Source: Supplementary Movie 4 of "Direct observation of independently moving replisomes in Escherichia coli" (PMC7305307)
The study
The authors change the shape of live E. coli cells so that a single chromosome is easier to resolve, start replication in synchrony, and film the DNA and labelled sites or replication proteins to study how the chromosome is copied and segregated.

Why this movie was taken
It is a time-lapse of a widened cell (K12 AB1157 background). A22, which inhibits MreB polymerisation, widens the cells. A temperature-sensitive dnaC allele blocks new rounds of replication at 40 °C; about 10 min at room temperature lets replication start, then cells return to 40 °C for imaging under an agarose pad. Grey is DNA (HU-mYPet); red is an array near the replication origin (ori1, LacI-mCherry); cyan is an array in the terminus region (ter3, TetR-mCerulean). Single merged panel; the cell outline is not marked in the two frames seen. Imaging is fluorescence microscopy, probably deconvolved widefield. Frame interval and the length of the white scale bar are not stated for this movie.

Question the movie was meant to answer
How do the chromosome and its labelled origin and terminus regions change in shape, number and position over time after replication is allowed to start?

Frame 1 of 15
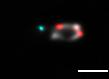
The circular *E. coli* chromosome is normally folded into a crowded nucleoid in a narrow rod. Here A22 blocks MreB polymerisation, so the cell widens and the chromosome has room to open out. HU-mYPet reports the DNA path, LacI-mCherry marks ori1 near the origin, and TetR-mCerulean marks ter3 in the terminus region. DnaC loads the replicative helicase, so the brief shift to room temperature lets initiation occur; back at 40 °C, forks already running can continue while new rounds are blocked. Two forks then travel from the origin in opposite directions toward the terminus, so ori1 should double early and ter3 late. The movie asks how the copied arms are arranged and separated meanwhile.

This chromosome appears to have already started replicating: two clear ori1 foci lie well apart along a curved DNA contour around a DNA-poor centre, while ter3 remains a single focus. A DNA-dense spot between the origins carries only the fading shoulder of the neighbouring ori1 signal, so it gives no sign of a third copy. The ter3 focus sits beyond the visible HU signal, at the open end of the contour. In other widened cells the terminus is an ultrathin, flexible DNA string (PMC6522522), which is probably too thin to show here, although without a cell outline I cannot rule out that ter3 belongs to a neighbour.

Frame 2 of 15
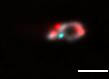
The partly copied chromosome has rearranged, bringing its terminus region into the nucleoid. The single ter3 focus has left its outlying site and now lies where a nearly closed DNA ring meets a smaller DNA mass, which makes the earlier neighbour-cell explanation less likely. A shift of more than half the nucleoid's length probably reflects the mobility of terminus DNA in a widened cell, perhaps as growing sister arms draw it inward. One ter3 focus suggests that this locus is uncopied, or copied but unresolved.

The origin regions remain at opposite ends. One ori1 focus holds its place, another mCherry patch has appeared beside it on the small DNA mass, and the far signal has spread along the ring's outer arc. Three patches exceed the two expected from one round, but mCherry is raised even outside the cell in this frame, so display contrast or out-of-focus haze may account for much of the spread. Otherwise, a distorted array or nonspecific LacI-mCherry binding is likelier than extra initiation under the DnaC block. The ring-plus-mass shape could be a replicating theta structure, but fork positions are unlabelled here.

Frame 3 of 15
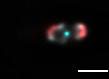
The chromosome is now resolving into two domains, probably the growing sister copies, with the terminus region between them. The ring has opened: its origin-bearing far side has drawn into a compact crescent, while the small opposite mass has extended into a wider, curved arc. HU-mYPet is weak between them, and the single ter3 focus sits in that gap, almost midway along the nucleoid. This ori1–ter3–ori1 order fits two origin-led sisters still joined through uncopied terminus DNA, although ter3 could also be copied but cohesive or unresolved. The HU-poor gap does not show that the sisters have disconnected, since a thin DNA bridge could be too dim to see.

LacI-mCherry now lies in broad bands along the outer side of both domains. The two patches at one end have blended, which weakens the earlier case for three ori1 copies. Moving or stretched arrays, or LacI binding elsewhere on DNA, could produce such bands.

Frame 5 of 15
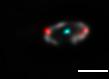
The two origin regions are moving apart while the terminus stays between them, so the copied DNA appears to be segregating outward, origin first. The ori1 signals now cap opposite ends of the nucleoid, about a quarter farther apart than before. From each, HU-mYPet traces two curved arms reaching back toward the middle. An origin at the bend with an arm on either side is what a partly copied sister should look like, each arm probably being part of one replichore, though no arm locus is labelled to prove it.

Both LacI-mCherry bands have shrunk, one to a compact focus and the other to a focus with a tail. This favours one ori1 copy per sister, with the earlier breadth probably due to array motion or stretching.

ter3 remains single and has barely moved, as expected if the terminus is uncopied or its copies are still held together. The dim DNA around it still leaves the sisters' connection unresolved.

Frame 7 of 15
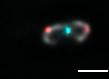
Outward origin movement has paused, while the two sisters keep reshaping around a shared terminus region. The ori1 signals still cap opposite ends at nearly the same separation, so the origins may have reached the limits of the available space, though the cell edge is unmarked. HU-mYPet still traces an arc on each side, and one sister has curled into a tighter C as its lower arm drew back from the middle. Such bending without further origin separation probably reflects flexible arms with room to move.

ter3 stays between the sisters, shifting only slightly, and now lies near the tip of the other sister's upper arm. Its focus is larger and roughly twice as bright as in the preceding frame, though no more elongated. That is what newly copied, unresolved ter3 loci would give, but display contrast or focus could do the same; two copies are not yet shown.

LacI-mCherry remains compact at one origin but has dimmed and spread at the other. Uniform bleaching would not explain that difference; focus or array stretching could. The tightening noted earlier was therefore temporary there, and is weak evidence for copy number.

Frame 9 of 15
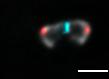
The sister origins have moved outward again, by roughly an eighth of their previous separation, so the earlier pause was not the limit of available space. About three quarters of the gain came from one sister, whose ori1 shifted outward while the other moved only a little. Both LacI-mCherry signals are now compact and single; the spreading passed from one sister's origin to the other's and then cleared, which again favours one ori1 per sister with a flexible array.

HU-mYPet runs as a faint, nearly continuous arc from one origin through the ter3 site to the other. The gap in this arc was already shallow before, so this is not a new link, but it suggests that the sisters still meet at the terminus, though overlap could look the same. On the opposite side the arms end apart, perhaps joined by DNA too dim to see.

ter3 has become a bar almost twice as long as wide, lying across the nucleoid axis, and it keeps the greater brightness that appeared at the pause. It could be two newly copied loci still held together, or one stretched or moving array; without two separate foci, its duplication remains unproven.

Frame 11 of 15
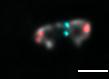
The terminus region has probably now been copied: TetR-mCerulean shows two distinct ter3 foci where there had been one. Together they are about as bright as the preceding compact focus and bar, and about twice as bright as the single focus early in the movie, which strengthens the reading of the bar as paired sister loci, although display contrast is uncalibrated. The signal drew back into one compact focus before splitting; in other *E. coli* work, new ter3 sisters also transiently separate and rejoin (PMC4738335). A split in a single stretched array is less likely but not excluded. Copying ter3 means a fork has passed that site, not that the whole chromosome is finished.

The ter3 copies have separated across the nucleoid rather than toward the two origins, so they are not yet assigned to opposite sisters. In other *E. coli* work, MatP and unresolved DNA links delay terminus separation (PMC7394560); either could act here.

One origin has moved farther outward, but the net ori1 separation grew by only about 6%. Its LacI-mCherry signal has two lobes, probably from array stretching, since DnaC inactivation should prevent another round. The HU-mYPet arc still approaches ter3 from both sisters, so they may remain linked there.

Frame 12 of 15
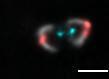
The sister terminus regions are now parting along the same axis as the origins, so segregation appears to have reached the last-copied part of the chromosome. The two ter3 foci have swung from lying across the nucleoid to lying along it, about one and a half times farther apart. Each now sits toward the open side of a different C-shaped sister, opposite its ori1. They can thus be tentatively assigned to separate sisters, and a single split array becomes much less likely.

The origins did not separate further; one even drifted slightly inward. Further origin movement is therefore not needed for this step. Release of terminus cohesion or links, perhaps by topoisomerase IV, could let the ter3 copies part, but neither is labelled.

The HU-mYPet arc that approached ter3 from both sisters is now interrupted, although a dim DNA link could remain. The two-lobed LacI-mCherry signal has switched sisters, supporting array stretching over extra origin copies.

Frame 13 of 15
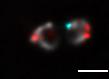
The sister chromosomes have moved farther apart, but the terminus separation seen just before is no longer visible. The ori1 regions are about 15% more distant, almost entirely because one sister's origin moved outward and its HU-mYPet arms bent back behind it. That sister now forms a deeper C with a bead of DNA at one arm tip, probably locally folded DNA.

Only one ter3 focus remains, compact at the upper arm tip of the other sister; the sister that moved has none. Two rejoined copies should carry the summed signal of the pair, but this focus has only about half of it, close to that of the brighter member alone. The dimmer copy has therefore more probably left focus or lost TetR-mCerulean signal than rejoined its sister, although uncalibrated display contrast leaves rejoining possible. Either way, lasting separation of the termini is not shown. No clear HU-mYPet link crosses the gap, but a thin one could be too dim.

LacI-mCherry stays compact on the moving sister and two-lobed on the other. Two frames of lobing in the same sister make an extra ori1 copy slightly harder to dismiss, though array stretching remains likelier under the DnaC block.

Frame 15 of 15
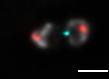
The two sisters remain well separated, but the movie ends without lasting separation of their terminus regions being shown. One sister has opened from a C into a nearly closed HU-mYPet ring, with ori1 on its outer side and ter3 opposite, at the remaining gap. That is the expected layout of a circular chromosome whose two arms meet at the terminus. The other sister has folded from a C into a sharper V and still shows no ter3. The single focus has stayed at about half the signal of the earlier pair, so the second terminus is more probably out of focus, unlabelled or bleached than held in that focus with its sister's, though display contrast is uncalibrated. No distinct DNA bridge is visible, but a thin one could be too dim.

The origins have drifted about 8% closer, mostly through the ring-shaped sister, so part of the last gain was reversible movement.

LacI-mCherry lobing vanished from that sister and appeared briefly in the other, so I withdraw my growing suspicion of an extra ori1; array stretching fits better.

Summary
In *E. coli*, two forks copy the circular chromosome from the origin towards the terminus, and the copied origins separate while the terminus still joins the sisters. A22 widening makes this layout visible, and the DnaC block limits the cell to roughly one round. No frame interval is given, so times are frame numbers.

By frame 1, at least two ori1 signals were already apart, with one ter3 focus outside the visible HU-mYPet signal. By frame 3, ter3 lay between two origin-bearing domains. Through frame 9, the origins moved outward in steps while each sister formed a C, with ori1 at its bend and probably one replichore in each arm. The ori1 separation doubled between frames 1 and 9, and then changed less. ter3 brightened about twofold from frame 7, lengthened by frame 9, was two foci in frames 11 and 12, and was one focus of about half that brightness from frame 13 onward. At the end, one sister was nearly a closed ring and the other a V. This fits origin-first segregation with the terminus last, but completed replication was not shown.

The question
The movie answers it partly. Shape is clearest: a curved contour (frame 1) becomes two facing arcs (frames 3 to 12), then a ring-like sister and a V (frame 15). Position is also clear: the origins move to opposite outer sides while ter3 stays mostly between them from frame 3 onward. Number is less certain. ori1 was probably already duplicated at frame 1, so its duplication was missed, and extra patches or lobes came and went. ter3 was probably duplicated by frames 11 and 12, perhaps by frame 7, but two foci did not persist. Fork positions, arm identity and any thin link between sisters remain unresolved, and this is one cell.

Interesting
The ter3 copies part (frames 11 and 12), then only one focus is seen. In other *E. coli* work, new ter3 sisters transiently separate and rejoin (PMC4738335), and MatP and DNA links keep sister termini paired (PMC7394560). Here the last focus has about half the pair's signal, so loss of one copy from view fits better than rejoining. I am moderately sure two copies existed, and doubt that they rejoined, though the display is uncalibrated. Three-dimensional imaging with calibrated intensities, with MatP deletion or topoisomerase IV inhibition, would test this.

Origin separation was stepwise and often uneven: in frame 9 one ori1 moved about three times as far as the other, and in frame 13 nearly all the gain came from one sister. Sisters may be tethered or confined differently, or the nucleoid may simply drift. Confidence is moderate for the motion and low for the cause. Tracking many cells with marked outlines and replisomes could separate these.

ter3 often sat where HU-mYPet was weak (frames 1, 3, 12 and 15). In other widened cells the terminus is an ultrathin DNA string, and its low density is seen with several DNA labels (PMC6522522), so sparse, extended DNA is likelier than poor HU binding. The pattern is fairly clear, but its cause was not tested in this cell. A second terminus label would show how far the thin region extends during replication.

